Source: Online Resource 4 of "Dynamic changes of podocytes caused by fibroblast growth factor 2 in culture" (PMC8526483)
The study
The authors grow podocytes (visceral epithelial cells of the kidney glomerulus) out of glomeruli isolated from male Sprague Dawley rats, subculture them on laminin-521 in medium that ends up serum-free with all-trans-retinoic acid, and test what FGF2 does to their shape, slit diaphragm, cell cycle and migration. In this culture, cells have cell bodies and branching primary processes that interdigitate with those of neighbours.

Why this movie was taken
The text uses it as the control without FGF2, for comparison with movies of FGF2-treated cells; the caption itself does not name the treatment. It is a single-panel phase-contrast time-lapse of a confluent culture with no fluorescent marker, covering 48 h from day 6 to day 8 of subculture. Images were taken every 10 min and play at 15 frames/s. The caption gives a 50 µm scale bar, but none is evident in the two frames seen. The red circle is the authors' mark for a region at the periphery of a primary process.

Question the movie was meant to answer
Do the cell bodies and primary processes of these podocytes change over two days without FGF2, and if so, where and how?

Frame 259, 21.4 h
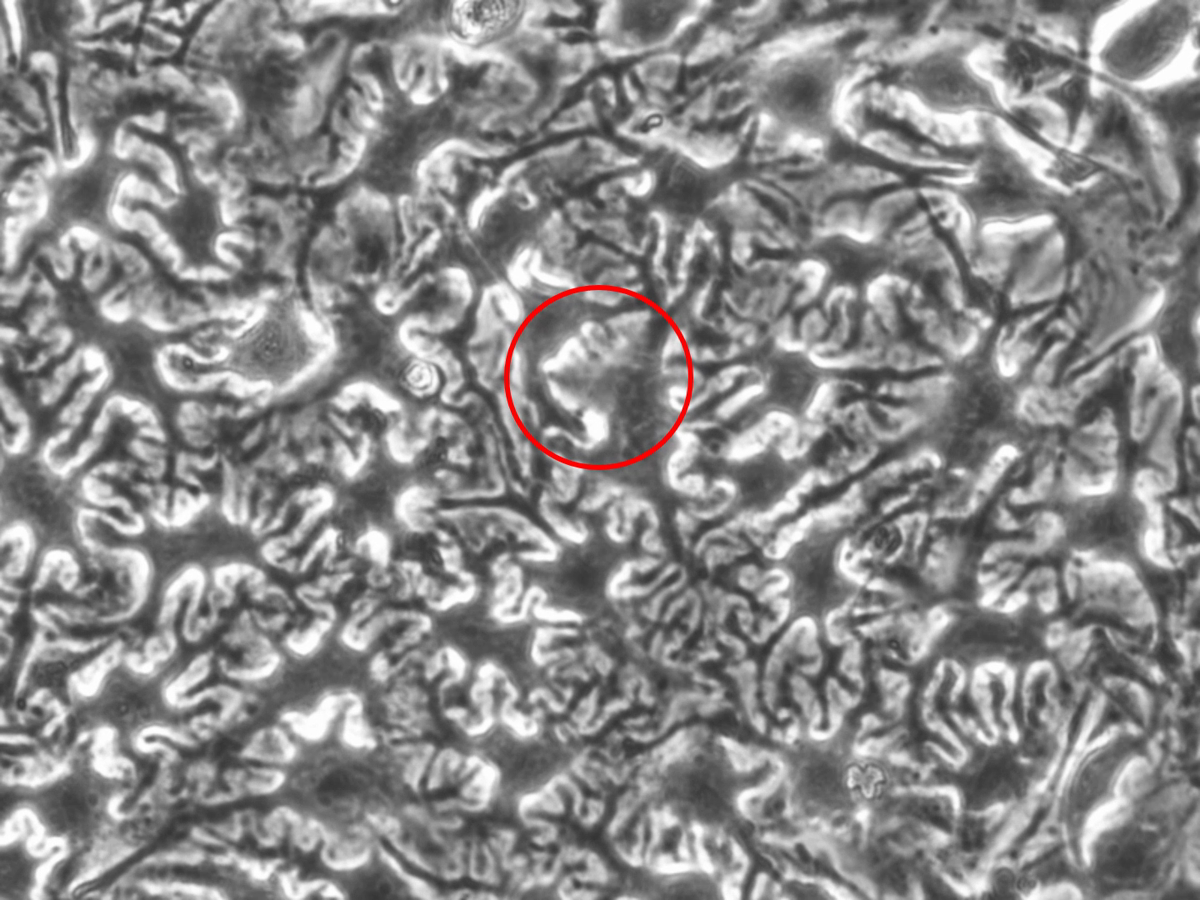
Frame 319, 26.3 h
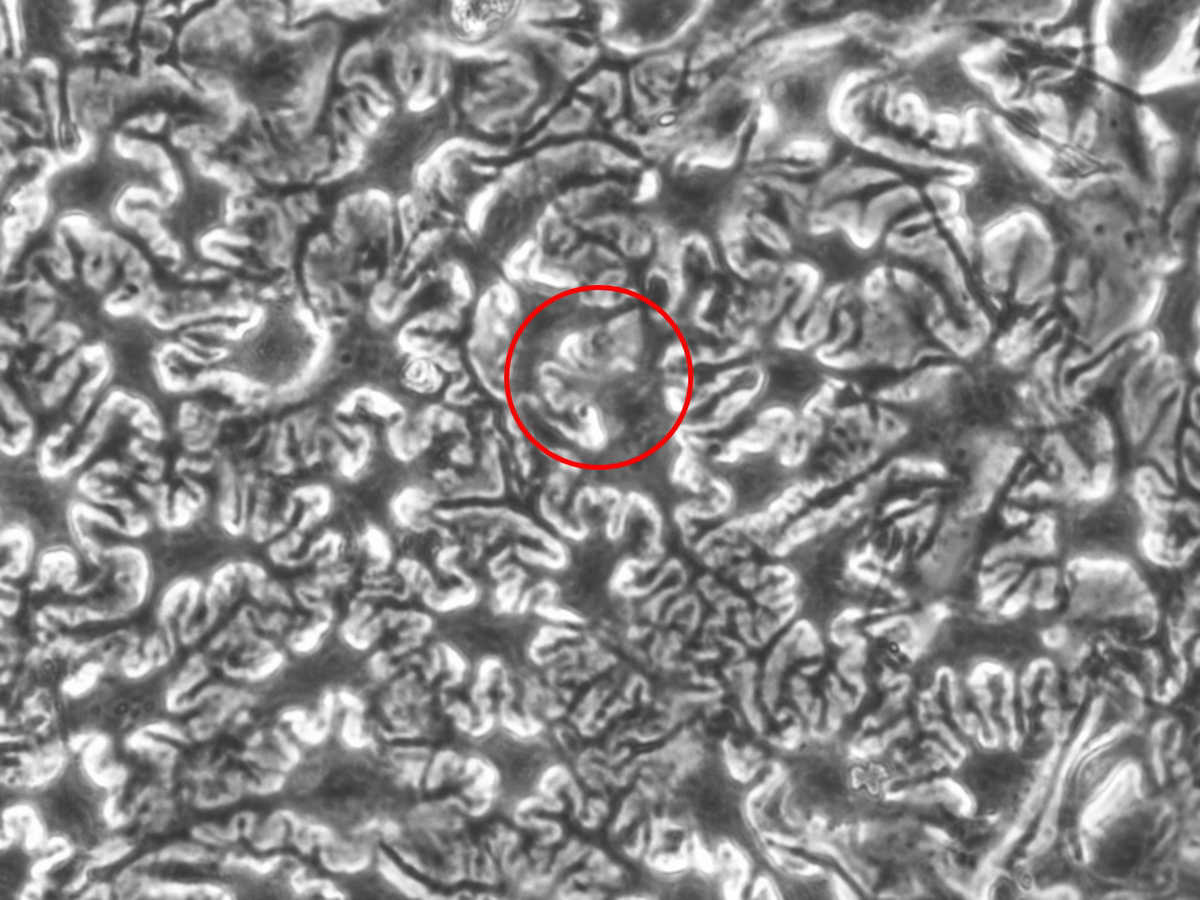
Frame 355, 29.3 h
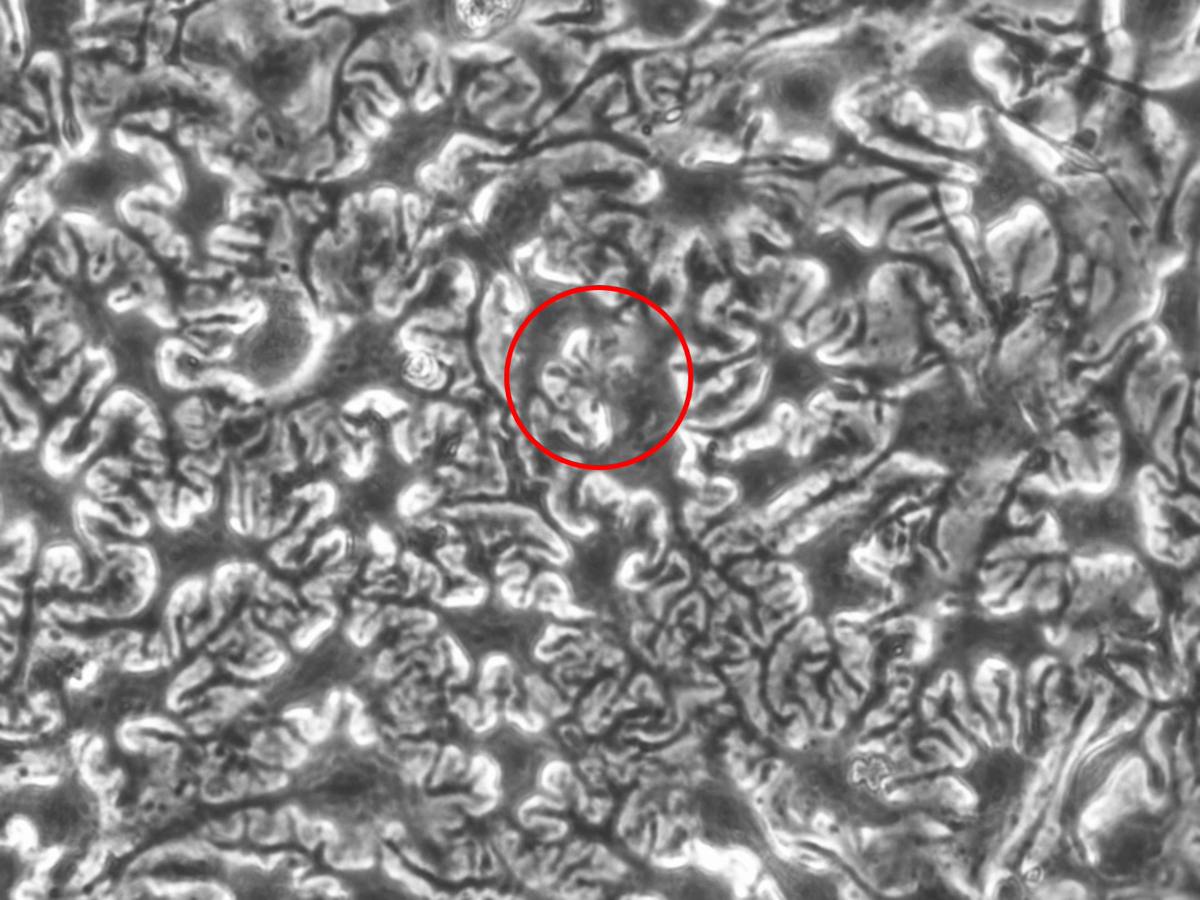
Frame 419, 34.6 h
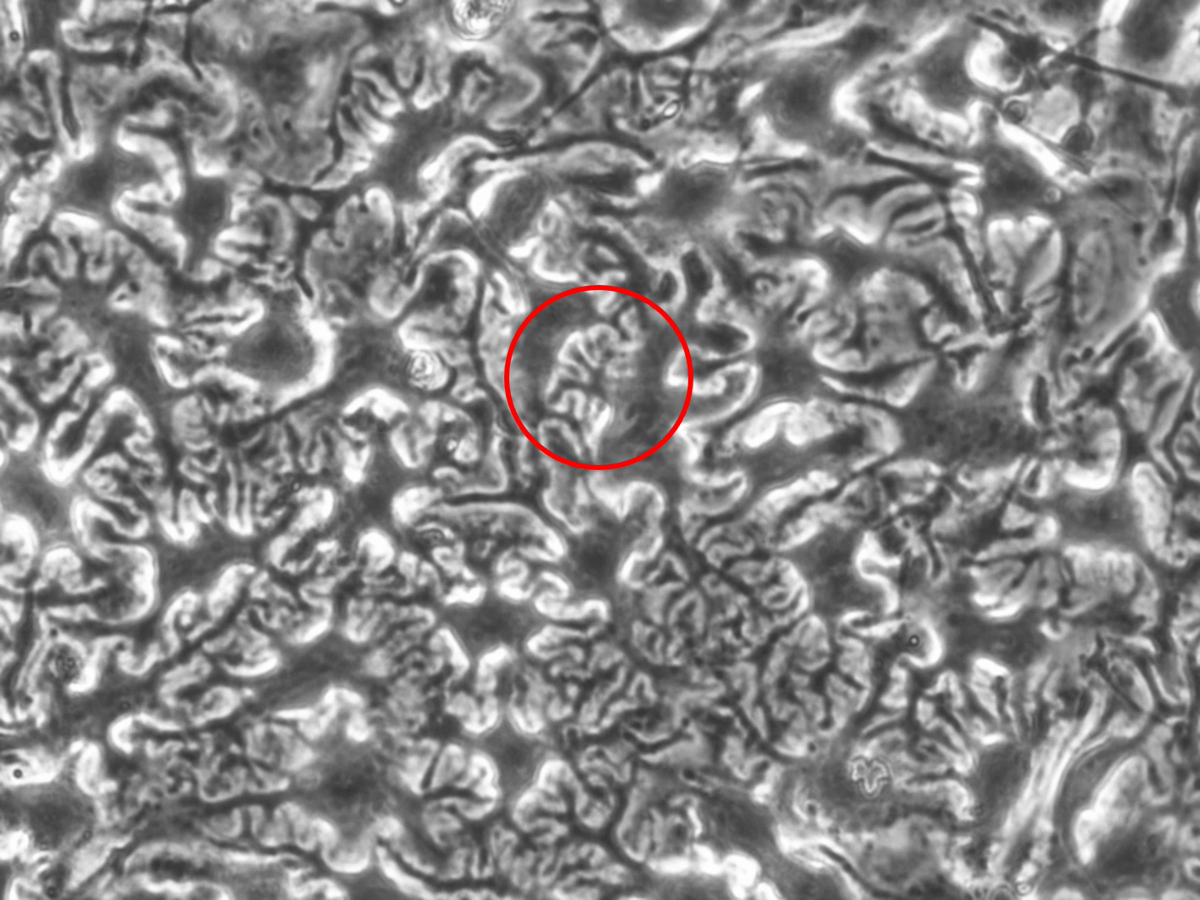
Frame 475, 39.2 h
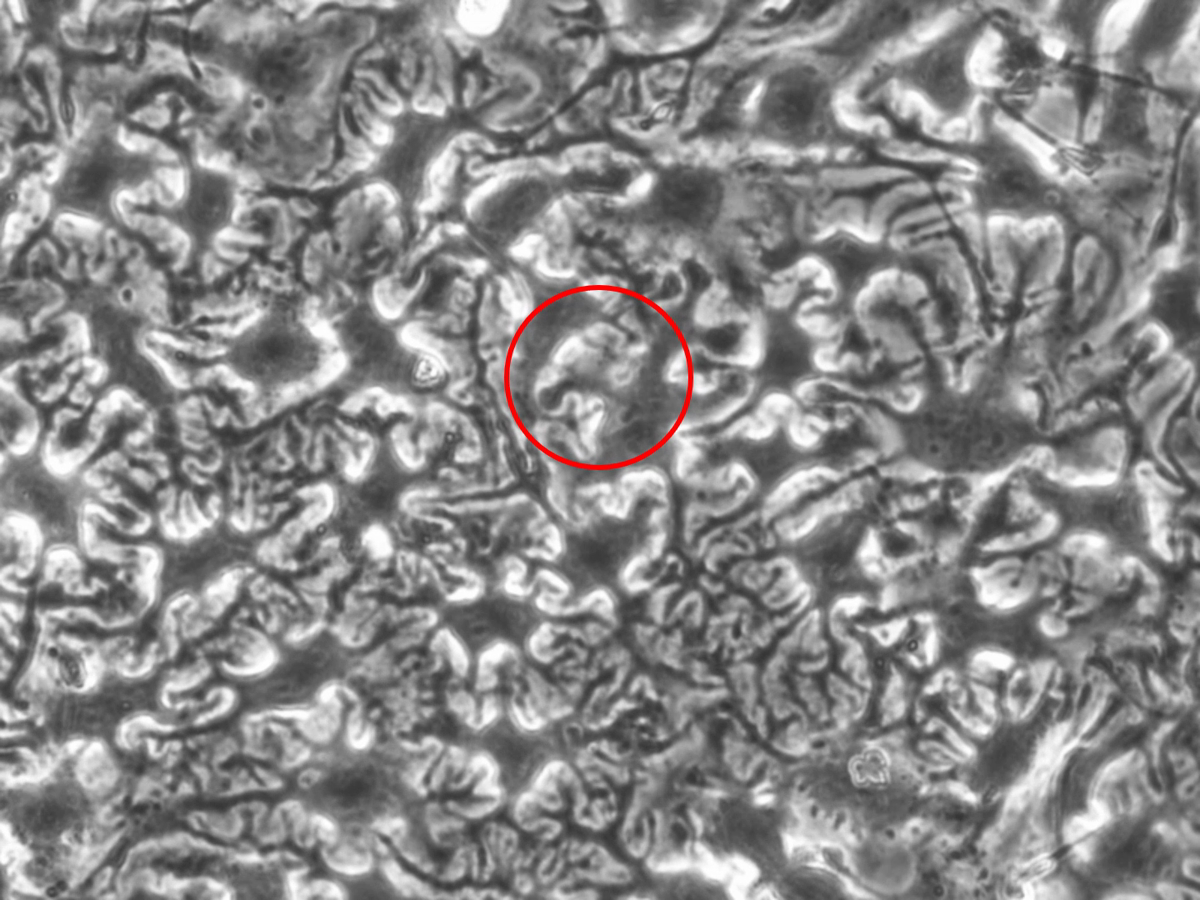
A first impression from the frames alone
A multi-contact patch becomes more finely folded while other areas become coarser. At the start this patch has fairly broad lobes with thick bright borders. From about 21-25 h it becomes a dense labyrinth of narrow dark branches, still recognisable at 48 h. Meanwhile the cell above and to the right of the circle becomes smoother. The nearly constant total outline could therefore combine opposite regional trends. Contacts of several cells changing together suggests coordination by shared tension, matrix or signalling, which is inference.

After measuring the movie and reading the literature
One patch of kidney cell branches grows denser
In one field of untreated kidney podocytes, one patch about 45 micrometres wide gained fine interlocking branches, mostly between about 11 and 28 hours, and kept them to 48 hours; whether the cells there acted together could not be tested.

The tests that matter most for coordination could not be run: unlabelled phase contrast does not show which twig belongs to which cell, there is no second unscratched control movie, and timing of neighbouring contacts was not repeated with the halo-insensitive measure. What follows concerns one patch in one field of one movie.

Podocytes here send branching primary processes into the gaps between cell bodies, where they interlock. Below and right of the red circle, two fan-shaped arbors bud and split new twigs. Ignoring bright halos, dark-branch length in the patch rises from 22.1 to 32.4 per 1000 pixels by 34 h (field 19.1 to 21.9), and zero crossings from 88.9 to 110.5 (field 90.1 to 96.5). Most of the gain falls between about 11 and 28 h, close to the reader's 21-25 h, and it persists. If magnification matches the FGF2 movies, the patch is about 45 µm wide (inference).

Several results limit this. Plain ridge detection does not single the patch out (above the 90th percentile in 0 of 9 settings, falling in 3 of 9). Halo dimming exaggerates the gain in the normalised version. Zero crossings also rise where FGF2-treated cells flatten. By the last epoch the largest branch gain lies elsewhere in the field. The upper-right area loses branches by some measures and not others, so whether local gains and losses balance stays open: 6 to 67% of windows fall, depending on the measure.

On coordination the evidence is divided. Net change clusters in space in 11, 13 and 10 of 18 settings at 75, 100 and 150 pixels, and the largest gain exceeds block shuffles (p 0.0175). One arbor filling adjacent tiles could give this, but clustering beyond one cell spacing is not excluded. Against coordination, roughly four-hour changes in neighbouring tiles hardly correlate (r 0.027, p 0.054; r -0.04, p 0.91), though a planted shared component of a quarter amplitude was detected. Half-rise times of six tiles spread from 6 to 20 h, but from the halo-sensitive metric and without errors.

A focus change is unlikely, since nearby debris stays sharp, but no proven substrate marker exists. One of two measured FGF2 movies shows a similar local gain, with late focus change; 40 ng/ml loses branches over 87-95% of windows, so the skeleton measure finds an obvious loss.

The paper reports repeated branch formation and loss in this movie, and unchanged morphology; Fig. 1a already shows fine beside coarse areas. The simplest reading is that known turnover ran in net gain here. MDCK borders fold by a comparable stochastic process. Only the measured local gain is added; its cause is untested.

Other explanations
1. Coordinated shared tension, matrix or signalling: about 12%. For: net clustering. Against: near-zero increment correlation. Not directly testable here; a slow cue that only sets final branch number would escape the increment test.
2. Focus or optics as the main cause: about 5-8%. For: patch contrast fell 49.8 to about 39 against 50.4 to 45.8 for the field, and high-frequency power rose in the patch (1.78 to 3.48) more than in the field (2.08 to about 2.8). Sharpening raises zero crossings 90.6 to 97.0. Against: sharpening does not reach 110, nor the clipped value of 32 (it gives 23.8); debris near the patch keeps its edge sharpness (17.9-23.6, no trend), and a ring-shaped particle left of the circle varies 21.6-27.2; twigs are seen forming. Neither particle is a proven substrate marker.
3. Halo dimming inflating the metric: true for much of the apparent doubling; a 24-47% gain remains in halo-clipped or contrast-insensitive measures.
4. Whole-field maturation to finer branching: about 30% as a contributor, not exclusive. For: field zero crossings 90.1 to 96.5. Against: unnormalised ridge totals are flat and the paper states no change.
5. Granules or thinning rather than branches: zero crossings also rise 83.4 to 104.7 in part of the 40 ng/ml movie where cells flatten, so that measure alone is not specific. In the patch, clipped skeleton, junctions and direct view agree on branches. Thinning as the reason for halo dimming is untested.

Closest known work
Nearest: PMC8526483 (source, opened in passages): same movie and branch turnover. What is left as new is only a measured net local gain, in 1 patch of 1 field, against a statement of unchanged morphology.
PMC10214399 (opened in passages): MDCK borders interdigitate through stochastic boundary motion plus shortening, with myosin puncta and uneven tension. Same kind of folding process; different cell, structure and scale.
PMC5373631 (opened in passages): model in which a uniform or local actin imbalance gives asynchronous loss of some foot processes and strengthening of neighbours. Similar side-by-side gain and loss; simulated foot processes, not primary-process branches.
PMC5333633 (opened in passages): states that healthy zebrafish podocytes keep their major-process branching pattern over 23 h; contrasts with this culture.
PMC5084896: tried, not in the open collection. PMC10177567: abstract opening only.

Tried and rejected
Locally normalised skeleton density as the size and timing of the effect: rejected, halo compression alone raises it by half. My own first claims, withdrawn on re-reading: 'no step, steady from the start', 'opposite trends rejected' and 'largest gain of any window' without limit; the halo-clipped values, the unnormalised settings and the last epoch respectively contradict them. High-frequency power as a focus test: follows structure, not decisive. Moran's I as proof of coordination between cells: not accepted, since it depends on threshold and cannot separate one arbor from several. Zero crossings as an FGF2 readout: rejected, they rise where cells flatten.

